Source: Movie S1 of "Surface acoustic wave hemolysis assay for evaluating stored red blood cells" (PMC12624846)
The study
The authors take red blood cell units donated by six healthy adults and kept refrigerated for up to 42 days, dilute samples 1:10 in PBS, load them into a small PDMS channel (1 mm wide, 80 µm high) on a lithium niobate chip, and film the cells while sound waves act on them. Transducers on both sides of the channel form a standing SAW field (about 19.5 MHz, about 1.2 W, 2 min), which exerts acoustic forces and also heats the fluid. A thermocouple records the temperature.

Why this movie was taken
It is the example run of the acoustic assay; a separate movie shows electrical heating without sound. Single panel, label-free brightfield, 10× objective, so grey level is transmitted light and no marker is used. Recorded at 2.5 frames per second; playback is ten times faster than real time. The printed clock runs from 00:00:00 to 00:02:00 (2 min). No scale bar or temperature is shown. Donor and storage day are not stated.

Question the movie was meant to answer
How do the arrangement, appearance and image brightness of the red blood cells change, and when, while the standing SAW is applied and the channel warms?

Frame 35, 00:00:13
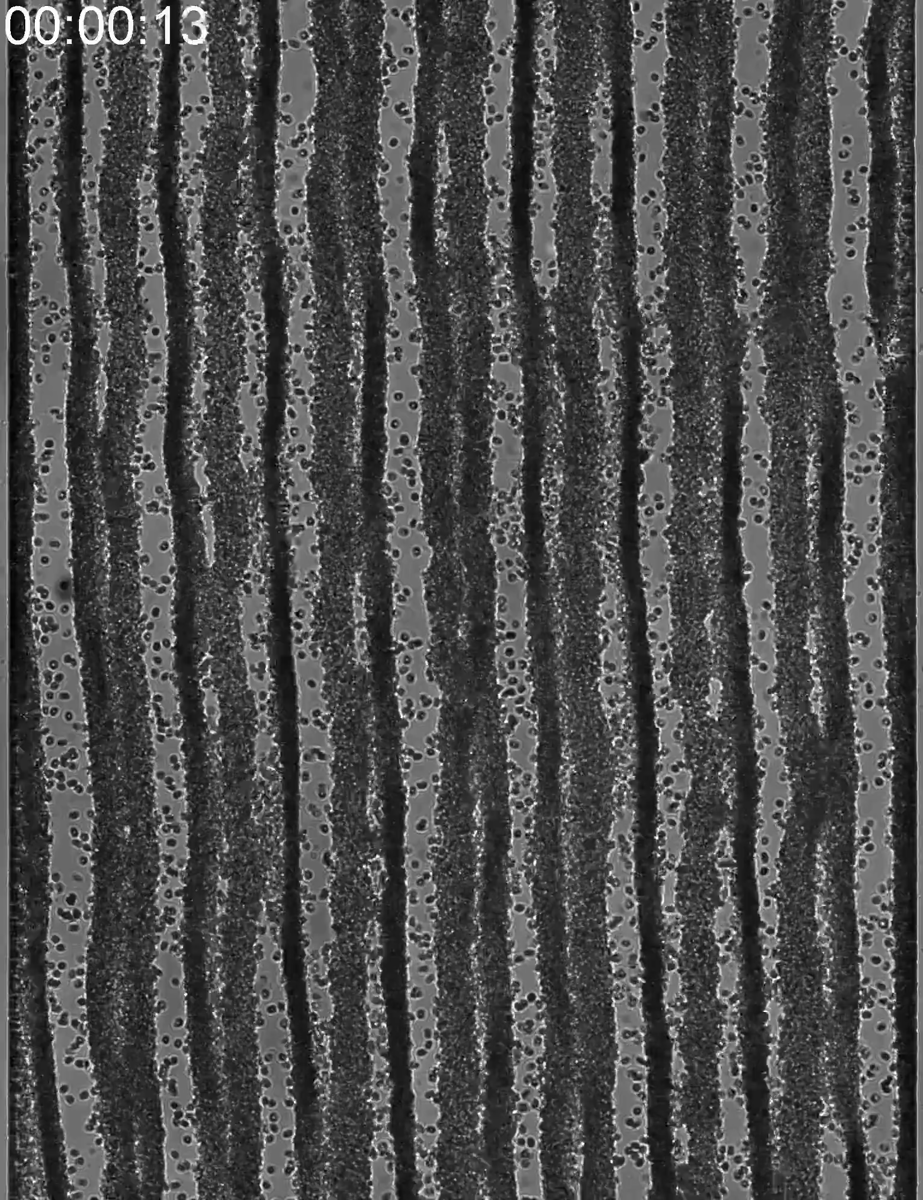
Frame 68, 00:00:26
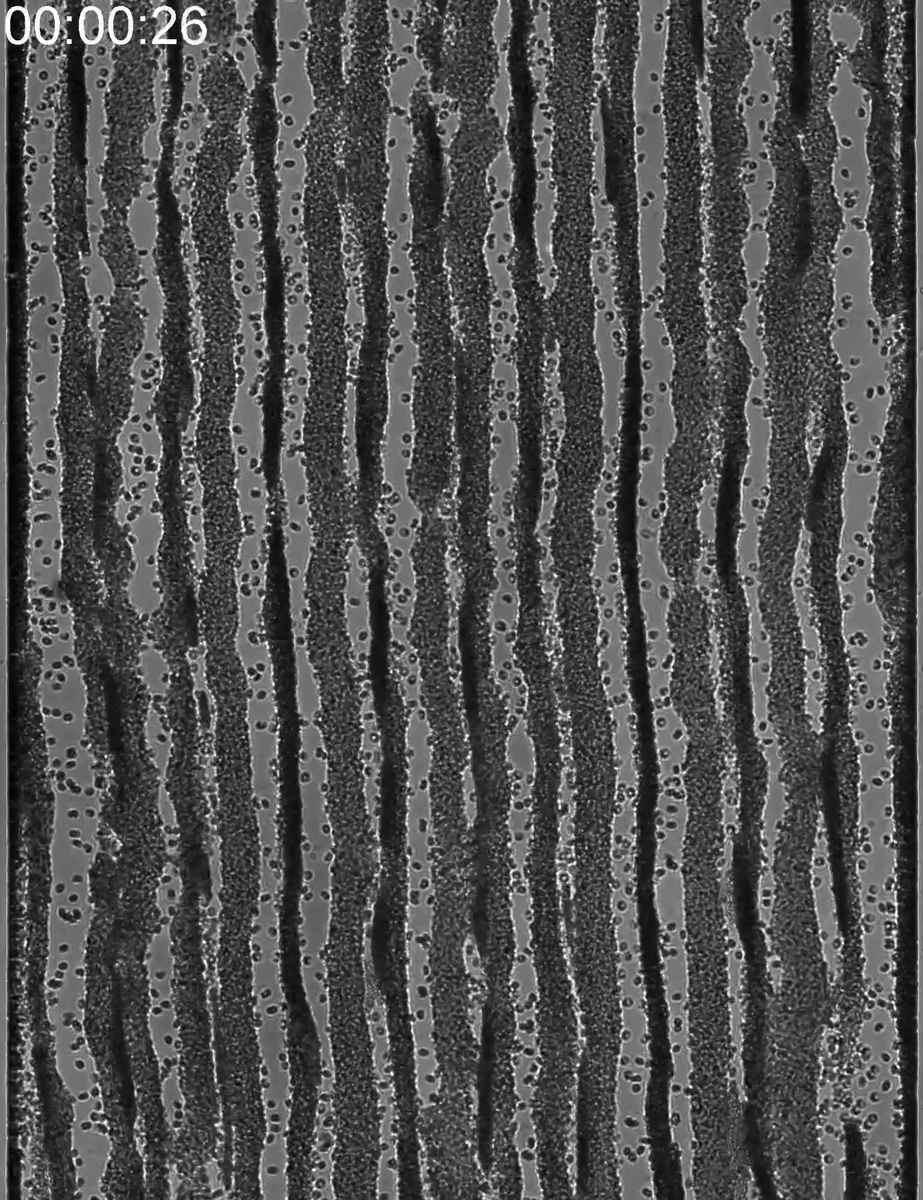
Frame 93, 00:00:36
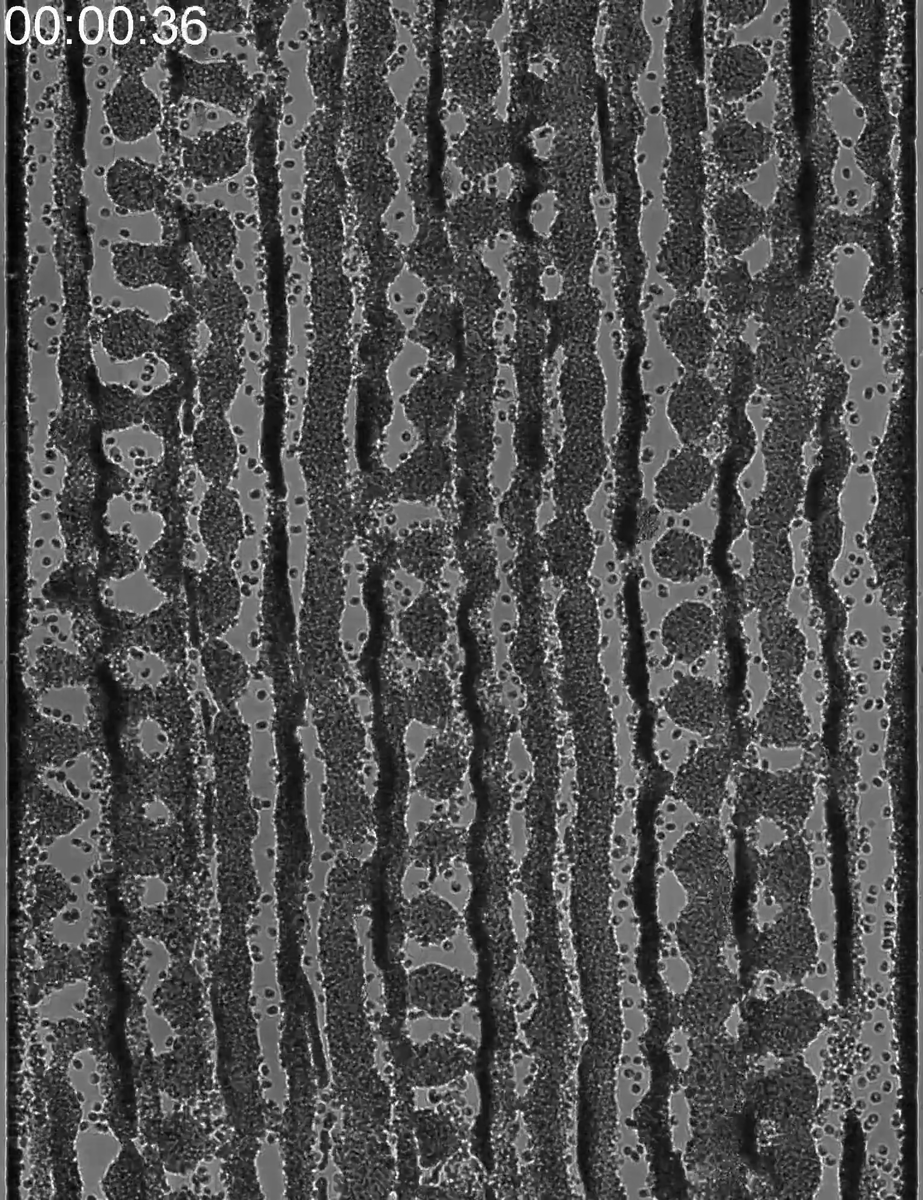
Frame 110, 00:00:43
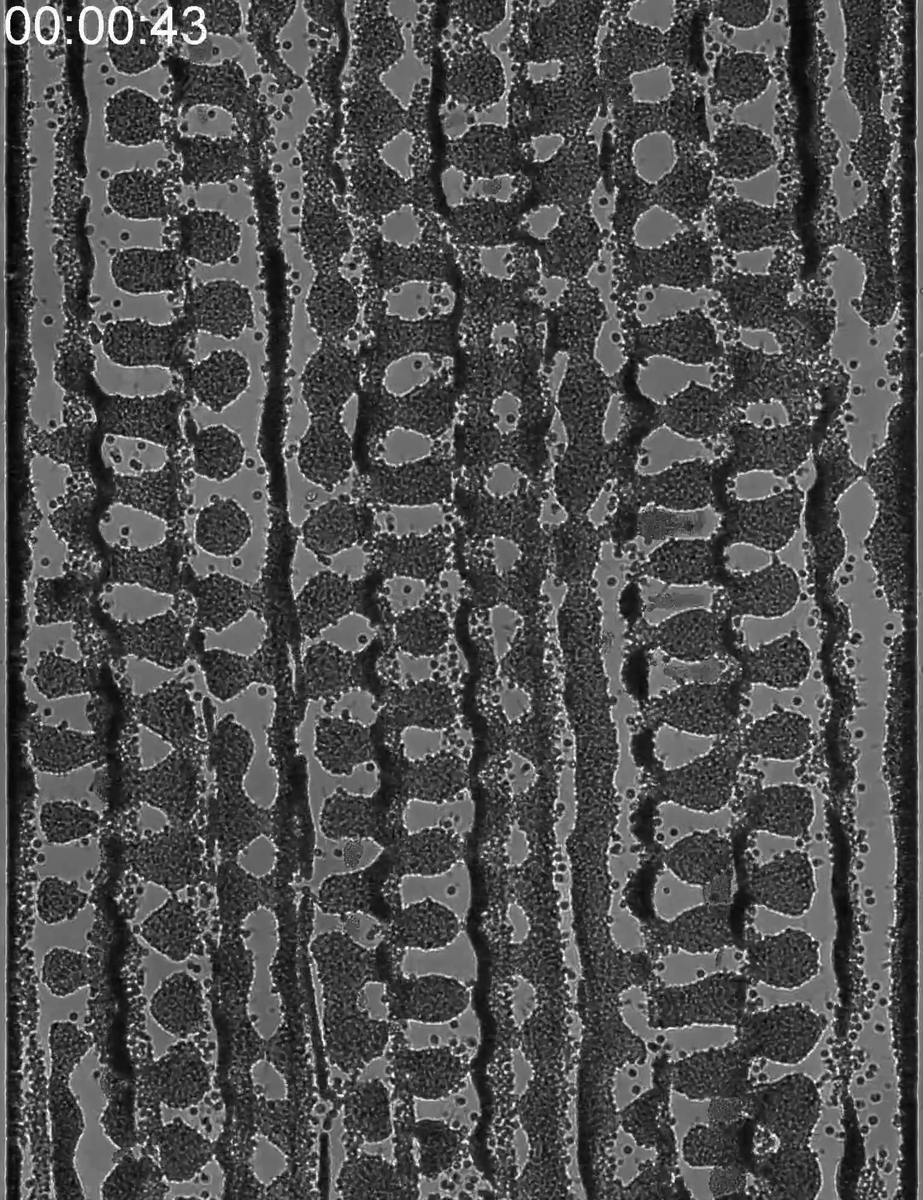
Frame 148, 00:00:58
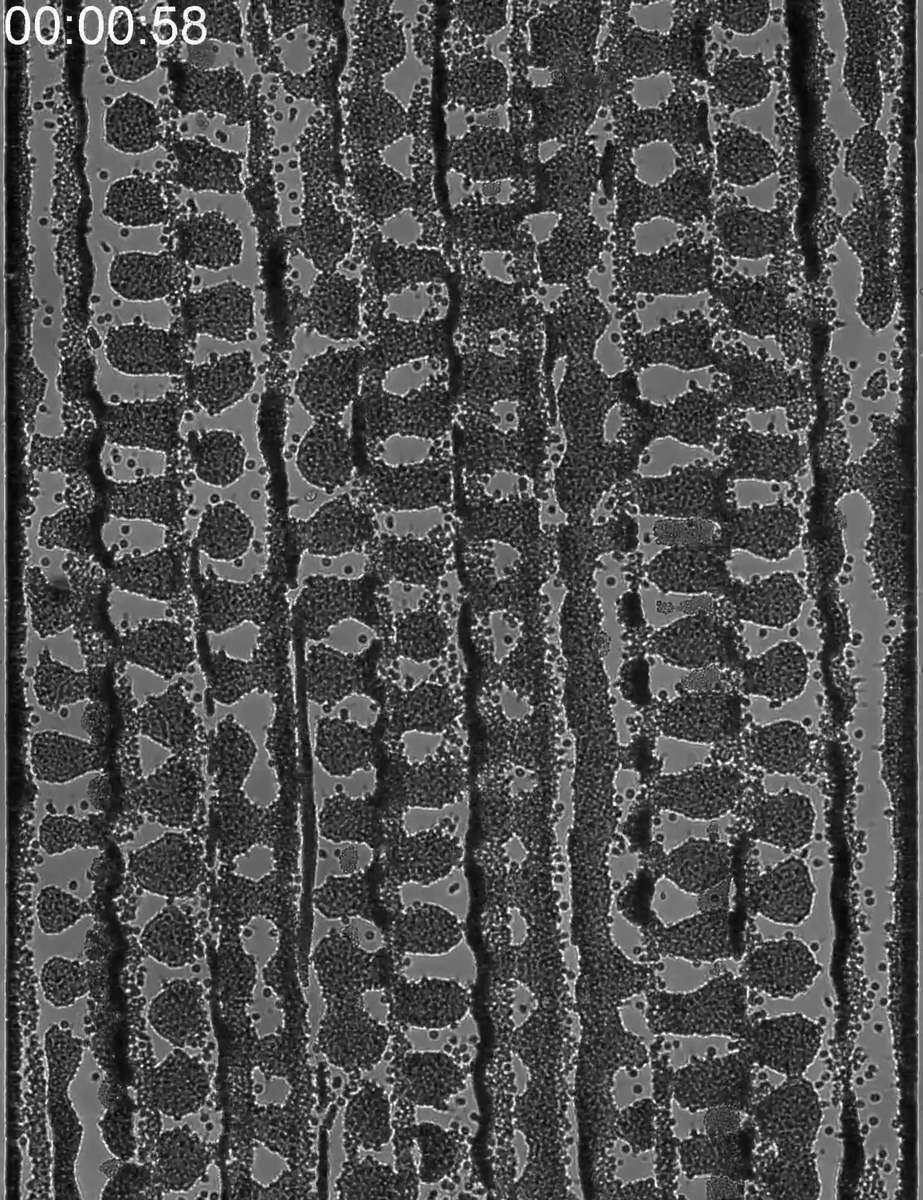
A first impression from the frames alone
A near-synchronous rounding step precedes visible lysis by about 40 s. Over roughly two seconds (clock 38–40) isolated lane cells change from elongated or pale-centred profiles to compact, uniformly dark, nearly circular bodies, then keep that shape until fading begins at about 82 s. The rounding is much more synchronous than the lysis, whose single-cell times spread over about ten seconds. Established: spectrin denatures near 49–50 °C. Inference: rounding may report a cooperative skeletal transition set mainly by temperature, while lysis reports variable membrane fragility. That would give two separate label-free readouts of storage damage from one run.

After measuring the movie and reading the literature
Heated blood cells round up before they burst
In one sound-driven run, red cells in the clear lanes became on average rounder and more compact over one to four seconds, about 46 seconds before bursting, and one heat-only run shows a sudden field-wide change at a comparable stage, which suggests, but does not prove, that heat is the trigger.

What could not be tested comes first. The cause needs sound on a cooled chip, resolved cells under heat alone, this run's temperature log and more donors. None is available here, so the cause is inferred from one sound run and one heat-only run.

What is seen: isolated objects in the clear lanes stay elongated from frame 62 to 94, then the share of elongated ones falls from about three quarters to one third by frame 105, with a fitted width near 1.1 s. The long axis shortens in 23 of 31 well-isolated tracked cells (p=0.011). Pooled short axes hardly change, and pale centres among round objects become rarer. The field rearranges at the same moment, with frame difference peaking at frame 99. Control windows show no change.

What counts against it: only 17 of the same 31 cells became rounder (p=0.13). Objects leave the lanes meanwhile. The strict segmentation shows elongated objects returning to 40-50 % by frames 128-152, on only 10-13 objects. Cell centres do not darken. Wall sharpness drifts during the step, then recovers. Cells are only about 10 pixels wide. The observation is therefore partly confirmed, as a population step.

The heat-only movie has a sudden field change at frame 90, before lysis at frame 155. Its cells are not resolved, and stage motion was not excluded. Mapped through an inferred heater start, it lies near 50 °C, beside the fall in Fig. 3A (n=126) that the authors assign to spectrin denaturation. Another study found 1 % discocytes after 49-50 °C. Heat-driven sphering is the best reading, about 65 %, and the source paper already holds half of it. The cell-level step in the sound run is what remains new.

The first reader's wider claim is not supported. One run cannot yield two readouts of storage damage. Lysis looks less synchronous partly because heating has slowed: between tiles the spread is about 0.8 °C at rounding and 0.6 °C at lysis.

One lead remains. On the average SAW curve the step lies near 57 °C, about 8 °C above its place under electrical heat. The published lysis gap is similar, 79.55 versus 71.95 °C. A probe that reads hotter than the cells would explain both, as sound heats PDMS directly. Sound stabilising both steps would also fit, and Fig. S4C, which lacks a clear early step, speaks against an easy brightness readout. Plotting both landmarks from the authors' per-frame logs would test this.

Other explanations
1. Sample change (elongated cells or doublets leave the lanes): 15 % as the main cause, and surely a contributor. For: objects fall 201 to 126 and the best-track ratio test fails (17/31, p=0.13). Against: long axis shrinks in 23/31 of the same tracks (p=0.011); 12/31 show individual gains over 0.1.
2. Loss of acoustic tilt with discs unchanged: 12 %. For: discs are oriented by standing fields (PMC6200821). Against: pooled short axis stays, long axis shrinks, pale centres among round objects fall 45 % to 8 % (later 20 %); sudden field change also without sound.
3. Focus or stage shift: 6 %. For: wall edge gradient falls 59.8 (frame 90) to 50.5 (frame 110), overlapping the step; Movie S2 also drifts. Against: gradient returns to 59.1 by frame 120 while ratio stays about 0.87-0.91 in tracks; frame 60 has gradient 50.8 with elongated cells.
4. Video compression: <2 %. A four-frame sharpness alternation runs throughout and gives no lasting step.

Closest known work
Nearest: PMC12624846 (source, opened): the same transition read from mean brightness under electrical heat at 49 °C and ascribed to spectrin. Left as new: the cell-scale rounding step and its timing in one sound run.
PMC6526551 (opened, passages): AFM after 30 min at 49-50 °C, 1.0 % discocytes, chaotic spectrin; incubated smears, no live timing, no sound.
PMC6200821 (opened, passages): acoustic orientation of red cells and altered scatter with spherocytes and thermal damage; flow cytometry, no time course in a SAW channel.
PMC12728720 (opened, keyword passages): SAW lysis temperature in sickle cell disease; no rounding passage found by my words.
PMC4490350 (opened, passages): sound heats PDMS directly; bears only on thermometry.
Searches: checks. Red cell sphering or budding near 50 °C is established knowledge, recalled here.

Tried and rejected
First segmentation returned nothing, rewritten. Movie S2 texture as a measure of rounding: unresolved and confounded by focus drift. Centre darkness as a marker: median does not darken. Tile rounding versus lysis time: r=-0.01, but spreads are only a few frames, so no conclusion on independence. Four-frame sharpness alternation: compression. Correction to my first version: a stated field area in µm² had no measurement behind it and is removed.

